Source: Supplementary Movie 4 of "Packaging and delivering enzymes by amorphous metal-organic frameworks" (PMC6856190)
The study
The authors package enzymes in metal-organic frameworks, either amorphous (aZIF) or crystalline (ZIF-8), deliver glucose oxidase (GOx) into living cultured cells with them, and follow intracellular glucose by fluorescence.

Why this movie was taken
It is one of a pair of recordings in the human breast cancer line MCF-7; this one uses GOx in crystalline ZIF-8, the other GOx in aZIF. The text implies the moderate dose (about 15 µg/mL composite). Cells were washed in glucose-free PBS, then dye (DCFH-DA, 10 µM) and composite were added together. Green is DCF, the fluorescent product formed when the de-esterified dye is oxidised by hydrogen peroxide, which GOx makes from glucose. The composite itself is not labelled. Single panel, wide field of cells in a 96-well plate, Operetta CLS high-content imager, 37 °C. The file description says 4 h of incubation, the main text 2 h; frame interval and scale are not given for the movie, and no clock is visible in the frames supplied.

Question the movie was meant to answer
How, if at all, does green fluorescence in the cells change over time with this composite?

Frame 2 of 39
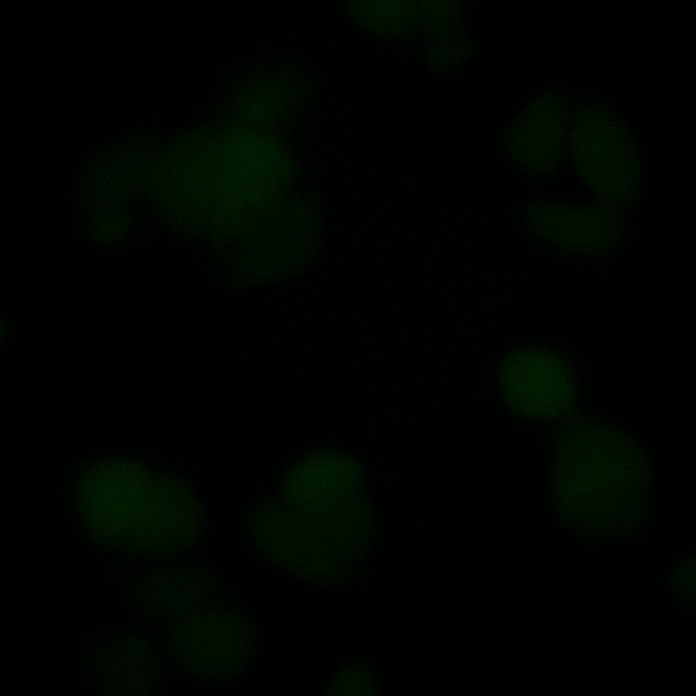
These MCF-7 cells, an epithelial breast cancer line that grows in adherent islands, are still dim but already oxidising the dye: DCF fills the cell bodies in small clusters and has risen by about three quarters in the typical cell since the first frame, with almost none between the cells. Cytosolic esterases strip the acetates from DCFH-DA and trap DCFH inside; oxidation then makes it fluoresce. GOx uses oxygen to convert glucose to gluconolactone and hydrogen peroxide, but peroxide oxidises DCFH efficiently only with help from peroxidases, haem proteins or iron, while catalase, peroxiredoxins and glutathione peroxidase remove it. DCF is thus an indirect, cumulative readout of glucose use by the enzyme.

With PBS supplying no glucose, the substrate must come mainly from the cells' remaining pool. The experiment asks whether GOx in crystalline ZIF-8 can reach it. The apertures of ideal ZIF-8, about 3.4 Å, are narrower than glucose, so the framework probably restricts access unless it has defects or dissolves, for example in acidic endosomes.

The small rounded cells are somewhat brighter than their broader neighbours, probably because they are thicker, though dye loading or redox state could differ. The diffuse signal fits cytosolic dye oxidised by ordinary metabolism, but early GOx activity cannot be excluded, and the unlabelled composite leaves uptake unseen.

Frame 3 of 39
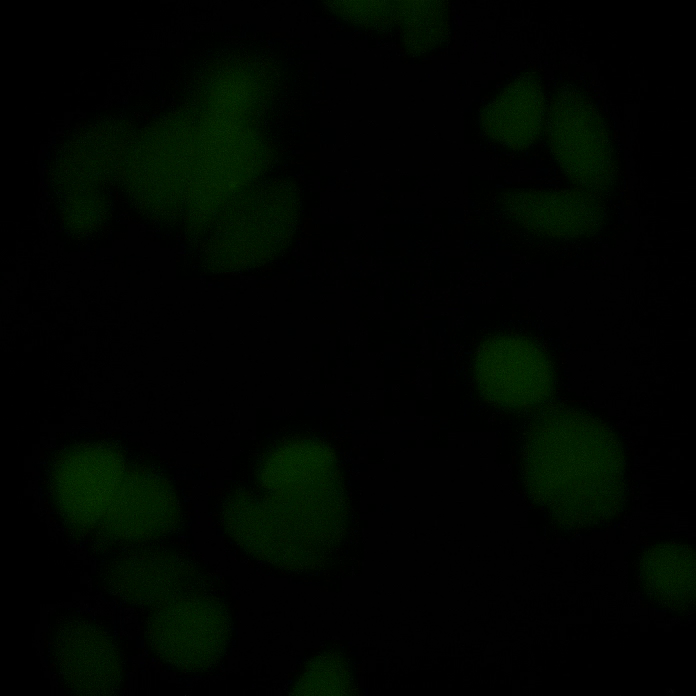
The MCF-7 cells accumulate DCF quickly: the signal rises by about half in the typical cell within this interval and in essentially every cell, the spread ones as well as the small rounded ones, which remain among the brightest. Somewhat sharper focus may add a little to this, and the cells' common displacement is a shift of the field, not migration.

Such a parallel rise points to a process the cells share. Because dye and composite were added together, DCFH-DA is probably still entering and being de-esterified, so ordinary metabolic oxidants act on a growing pool of DCFH. Repeated illumination can also oxidise this dye. GOx may contribute, but particle uptake would probably vary more from cell to cell. Uniformity cannot exclude it, though, since peroxide crosses membranes and could reach cells from enzyme outside them.

DCF stays diffuse through the cell bodies, as expected for a soluble product, so it does not show where oxidant is made. Without a dye-only control, this early rise cannot be assigned to GOx.

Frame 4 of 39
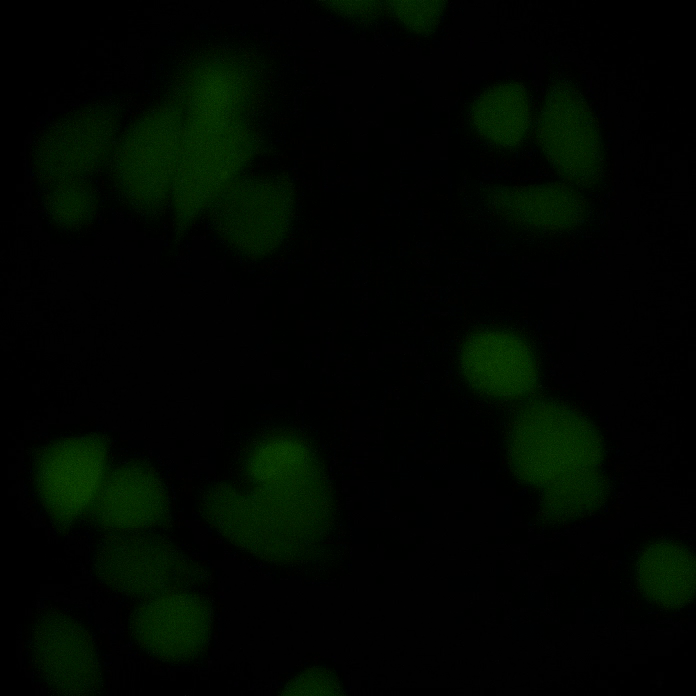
DCF keeps accumulating in the MCF-7 cells, so oxidation of the trapped dye is still outrunning any loss by leakage or bleaching. The typical cell gains about a third, less in proportion than in the last interval. The already bright compact cells gain most in absolute terms, but the dim, spread cell below the lower-left pair rises by nearly the same fraction as they do. Such a proportional gain fits cells with a similar oxidation rate per dye molecule, their brightness being set largely by thickness and loading; no difference in peroxide removal is needed to explain it. No cell breaks from its neighbours, as one might if a large particle load had begun releasing active GOx inside it.

Several cells look more compact and angular, and the broad body in the right-hand chain now resolves into a brighter cell and a dimmer neighbour. Changing focus probably explains much of this; some retraction in PBS is possible, but one interval cannot establish it.

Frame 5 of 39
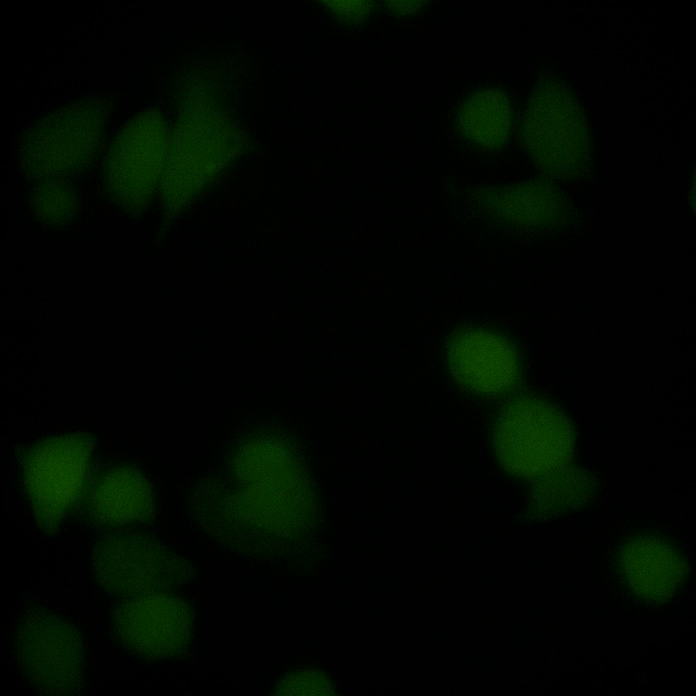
The MCF-7 cells keep accumulating DCF, by about a fifth in the typical cell, so the rise is slowing with each interval. Meanwhile the upper-left island abruptly loses signal from one member: the broad, dim cell at its lower right is gone, with no matching body nearby, while its neighbours remain. The compact bright body over the top of the same island also largely fades. Detachment is the simplest explanation, since cells held in PBS, without added calcium unless the buffer contains it, can loosen their cadherin contacts and adhesions. Membrane rupture, spilling the soluble dye, could look the same. The lost cell was dim and showed no oxidant burst beforehand, so nothing ties its loss to GOx.

Several remaining cells look rounder or more compact, notably the middle cell of the right-hand chain and the right cell of the lower-left pair. This strengthens the earlier suggestion of retraction, though focus still contributes. Rounding thickens the light path, so some of the brightening may reflect shape rather than new dye oxidation.

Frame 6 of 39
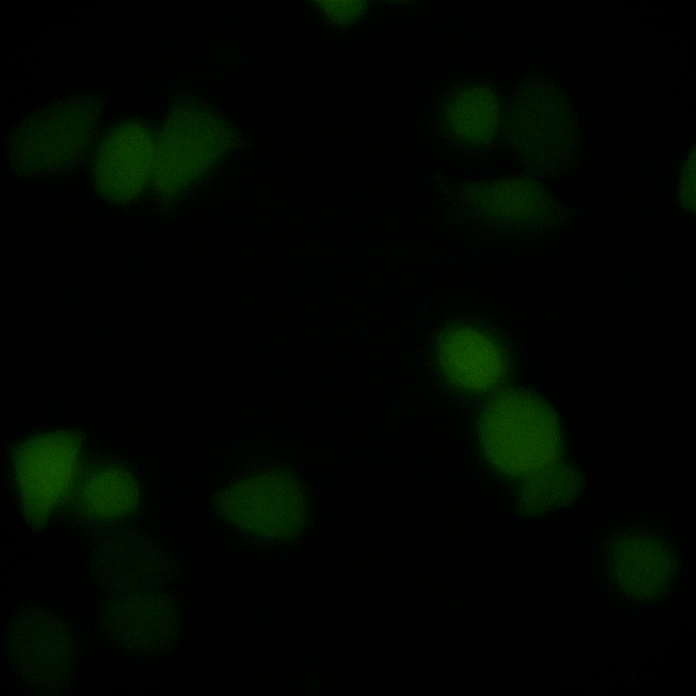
The MCF-7 population now splits: several cells gain a further 5–15% of DCF, while others lose it abruptly. The lower two members of the lower-left island lose about half but keep their outlines, as does the right-hand cell of the upper-right trio; the cell beside the island loses about a third and the isolated cell at lower right about a quarter. Focus or bleaching should not spare immediate neighbours so selectively, so the soluble dye is probably leaking through failing membranes. The cell-free medium, dark until about two frames ago, is beginning to brighten, as dye released from cells would make it. Fading therefore need not mean less peroxide.

Other cells disappear: the small round one beneath the upper-left island, one at the bottom edge, and the rounded and dim bodies flanking the central cell, which remains as a single wedge. Detachment or complete dye loss could explain these. In-place fading makes leakage a stronger alternative to the detachment I favoured in the last interval.

Glucose-free PBS, light, zinc from dissolving ZIF-8 or GOx-derived peroxide could injure cells; without controls, none can be singled out.

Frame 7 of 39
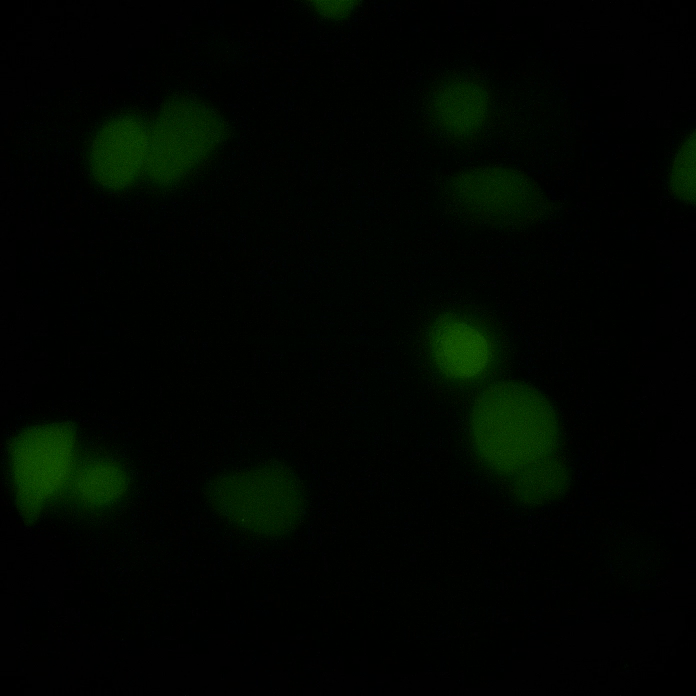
Dye loss now outweighs new DCF formation across these MCF-7 cells, reversing the earlier accumulation. The cells that had already dimmed go first: the isolated lower-right cell falls to a barely visible ghost in place, the faded members of the lower-left island vanish, and the right-hand cell of the upper-right group almost does. The dim left cell of the upper-left trio also disappears. Fading before disappearance, with a ghost left behind, strengthens the case for dye leaking through failing membranes, though the cells without a remnant may have detached. The cell-free medium keeps brightening, to more than twice its early level, which supports dye escaping into it.

The brightest survivors hold their DCF, and the compact cell even gains slightly, while the central wedge and the large middle cell of the right-hand chain dim by about a fifth. That large cell also broadens, which might be early swelling. Its upper neighbour stays bright but shows a dim crescent beside a brighter core, possibly a membrane bleb.

No cell shows an oxidant burst before fading. The falling signal cannot be read as lower peroxide, because the cells are no longer reliably retaining the dye.

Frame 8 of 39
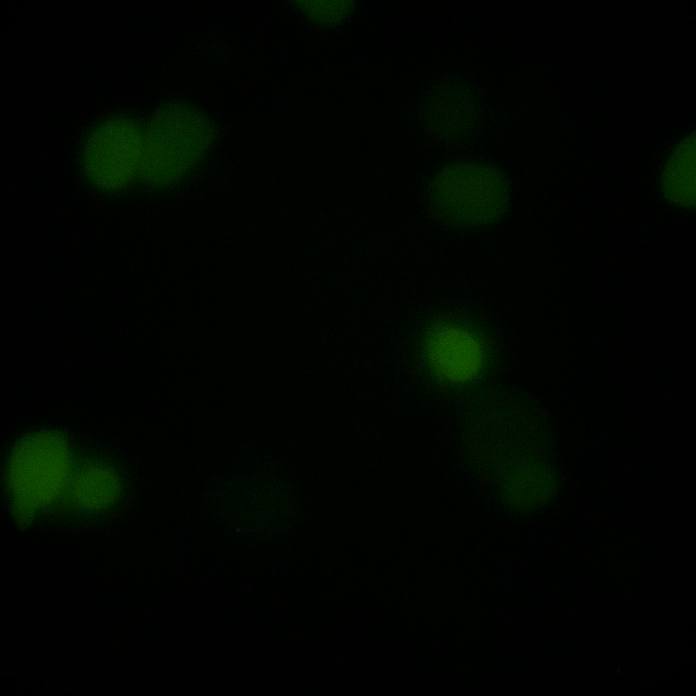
Three more MCF-7 cells abruptly lose most of their DCF: the large middle cell of the right-hand chain, the isolated central wedge and the upper cell of the upper-right pair. Each leaves a faint ghost in place, so detachment cannot explain these losses. Bleaching fits poorly too, because the small cell touching the large one keeps its signal. The plasma membrane has probably failed, letting this small soluble dye escape within one interval, and the medium between the cells goes on brightening, as escaping dye would make it.

The large cell looked slightly broader before fading, and its ghost stays broad, which fits swelling and lysis, but nothing here reports viability. DCF is poorly retained even by living hepatocyte lines (PMC8147027), though a loss this abrupt in one cell and not its neighbour fits rupture better than steady export.

The lower cell of the upper-right pair pulls in its pointed end and rounds, and the angular lower-left cell also rounds, so adhesion is probably weakening while their membranes still hold dye. The brightest cells are among the survivors, so high DCF does not predict early loss here, and GOx-derived peroxide remains unproven as the cause.

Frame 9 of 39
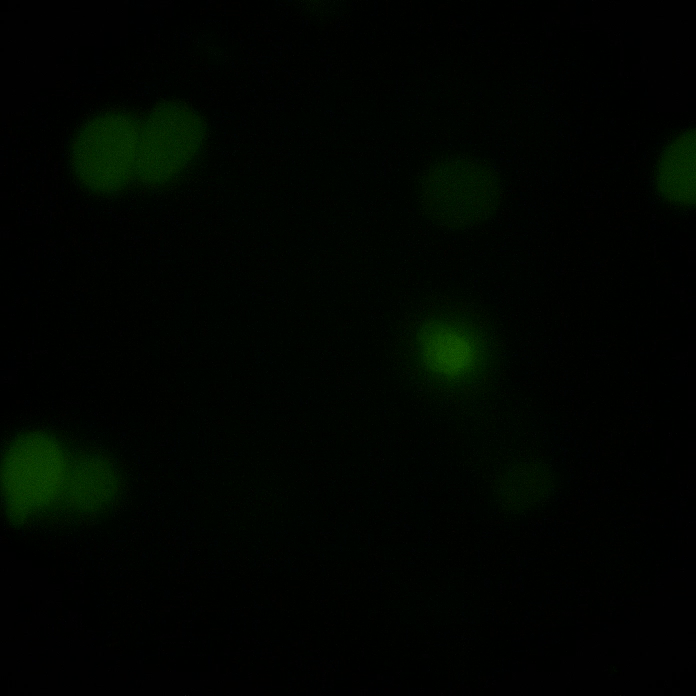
Membrane failure spreads to cells that still held DCF in the last interval. The cell at the top edge falls to a trace, far more than the slight field shift can explain. The small cell beneath the lysed member of the right-hand chain, whose retained dye argued against bleaching, now fades in place, as does the remaining cell of the upper-right pair. This one-by-one timing fits cells crossing a permeability threshold separately. Earlier ghosts nearly vanish, probably as residual dye diffuses away.

The left cell of the upper-left pair broadens and rounds as it dims, while its neighbour changes size little. That fits early swelling, which would dilute the dye, though softer focus may contribute. The compact cell with the dim crescent remains among the brightest but also weakens, so even strong signals are now falling.

No survivor gains DCF, so any new oxidation is hidden by loss. This cannot show whether GOx in ZIF-8 is inactive or its product is escaping.

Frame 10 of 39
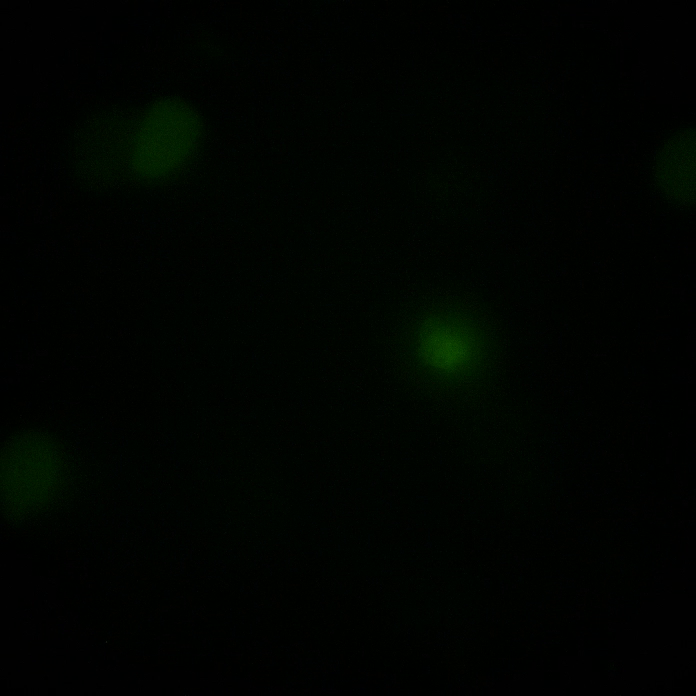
The MCF-7 cells continue to lose DCF, and the left cell of the upper-left pair, which had just broadened and rounded, now drops to a faint ghost while its touching neighbour dims only slightly. This repeats the order seen in the large cell of the right-hand chain, broadening and then sudden dye loss, so it strengthens the case for swelling followed by membrane failure, though membrane integrity is not measured directly.

The smaller lower-left cell disappears almost completely, while its partner and the right-edge cell fade strongly but keep their outlines. These two probably have leaking membranes, and bleaching may add to the loss. The ghosts left in the last interval have almost gone, as expected if residual dye is still escaping.

The compact cell remains brightest although it too weakens. Its larger starting signal could keep it visible longer, so persistence need not mean resistance. With so few cells retaining dye, DCF can now say little about GOx activity.

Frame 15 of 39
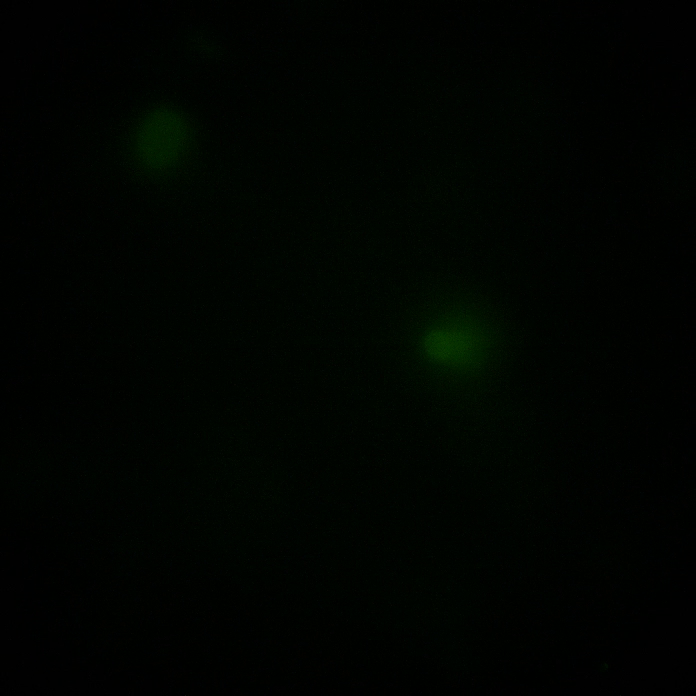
Only two MCF-7 cells still hold clear DCF, and their slow decline differs from the sudden losses before it. The lower-left and right-edge cells, which had faded strongly but kept their outlines, empty within one frame. The lower-left one leaves a brief trace, which supports the reading that their membranes were already leaking.

The upper-left survivor then dims gradually, its oval body becoming rounder and smaller. It does not broaden first, so swelling is not a universal prelude here. Its membrane probably still holds much of the dye, with slow leakage or bleaching removing the rest. The compact cell loses about a quarter of its core signal and then levels, while a small round body becomes distinct beside a hazier mass. This could be a bleb, a condensed part of a dying cell or an overlapping cell at another height, so the earlier bleb reading of its dim crescent remains uncertain.

Broad, very faint patches stay where several cells emptied, so their remains are probably still attached. The medium keeps brightening slowly although few dye-filled cells are left to supply it. Dye oxidised outside the cells may now contribute; loss from cells alone can no longer be assumed.

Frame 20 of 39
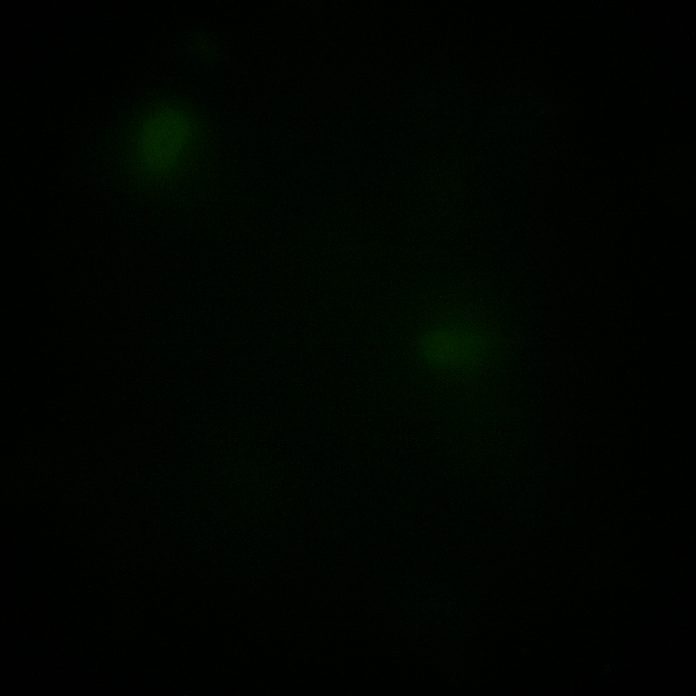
The last two MCF-7 cells now diverge: the compact cell loses almost half of its DCF signal, while the upper-left cell gains. The upper-left cell first looks smaller and hazier, then between frames 17 and 19 brightens to roughly 15% above its level at the start of the interval and becomes slightly more elongated. The gain remains when its haze is included, so a focus change alone explains it poorly, though a change in cell height could. New oxidation, by GOx or ordinary metabolism, is possible; so is uptake of DCF from the brightening medium, since extracellular DCF enters other cultured cells (PMC8147027). One cell cannot decide between them.

Bleaching alone should have dimmed both cells by similar fractions, so it cannot explain the divergence. The compact cell does not fade evenly: it loses over a quarter in one step, from frame 16 to 17, then declines more slowly. That suggests a sudden partial loss of dye or a shift of its bright part out of focus, followed by a leak. Its small round body merges into the haze and stays unidentified.

The medium rises steadily throughout, so DCF is still being added to the field even as the compact cell empties.

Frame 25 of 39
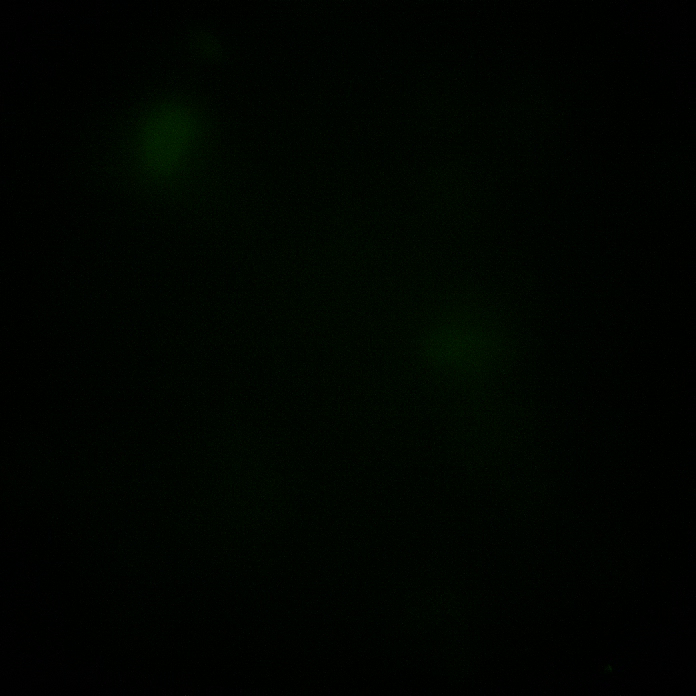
The last two MCF-7 cells are both losing DCF now, the compact one faster, by about two fifths. Its remaining core blurs into the surrounding haze, with most of the fall early in the interval and little change later. That slowing is what a passive leak would give as the dye gradient runs down, although bleaching also slows as fluorophore is used up.

The upper-left cell keeps its oval shape and most of its signal, then dims near the end to about a fifth below its level at the start of the interval. Its membrane has probably not ruptured, but any new oxidation or uptake no longer keeps pace with loss, so its earlier gain was not the start of a sustained GOx response.

A faint patch persists beyond the upper-left cell. It may be dye bound to the remains of a lost cell, or weak autofluorescence, rather than a cell newly producing oxidant. The medium stops brightening for a few frames and resumes by the end. No cell shows a delayed DCF rise that would suggest GOx in ZIF-8 becoming effective late, but so few dye-retaining cells make this a weak test.

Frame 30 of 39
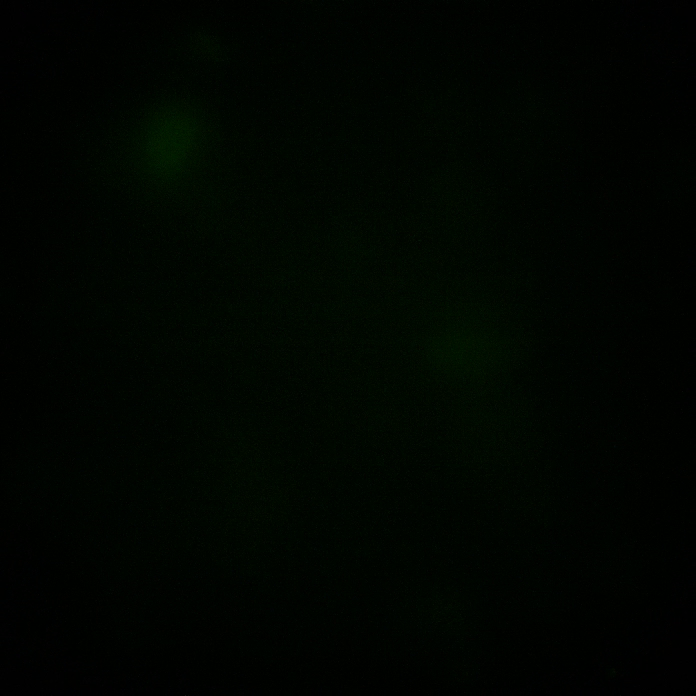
The last two MCF-7 cells go on losing DCF while the medium around them gains it. Measured above that medium, the compact cell drops by more than a quarter and the upper-left one by about a seventh, so the compact cell's contrast is vanishing both because it fades and because its surroundings brighten. Its slow decline still fits a leak or bleaching, and green autofluorescence from flavins may contribute to what remains.

The upper-left cell keeps its oval body without a sudden drop, so its membrane has probably not ruptured, although bound dye or autofluorescence could also persist in a dead cell. If glucose or GOx activity had simply run out in a tight cell, accumulated DCF should plateau; a fall needs dye loss or bleaching as well.

The medium rises by about a fifth. Two fading cells seem too small a source, so dye is probably being oxidised outside the cells: by GOx on particles there, by light, or by slow oxidation of DCFH freed from DCFH-DA. The faint patch beyond the upper-left cell does not brighten. No cell shows a delayed GOx response, but the field as a whole is not inactive.

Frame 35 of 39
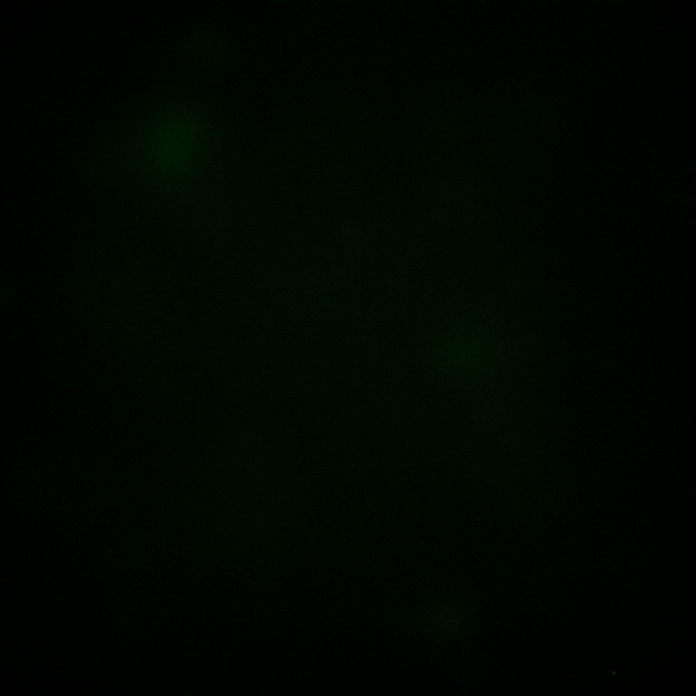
The last two MCF-7 cells look unchanged, but only because the medium is brightening under them: measured above it, the upper-left cell loses about a fifth and the compact cell about a quarter. They are therefore still losing DCF, by leakage or bleaching, rather than settling at a residue, and neither shows sudden membrane failure.

The medium itself brightens by about a quarter, faster than before, with hardly any dye-filled cells left to empty into it. That points to dye oxidised outside cells, where this movie cannot separate GOx in or released from ZIF-8 from light or spontaneous oxidation of the probe.

One faint patch near the bottom edge roughly doubles its contrast, most clearly in the last few frames, while the patch beyond the upper-left cell does not. A faint, cell-sized patch also begins to appear below the upper-left survivor, where none was evident before. Loose cells or remnants settling toward focus, or dead cells binding dye from the medium, are the likelier explanations. Local late oxidation cannot be excluded, but the two surviving cells do not share it, so it is poor evidence for GOx in ZIF-8 becoming active inside cells.

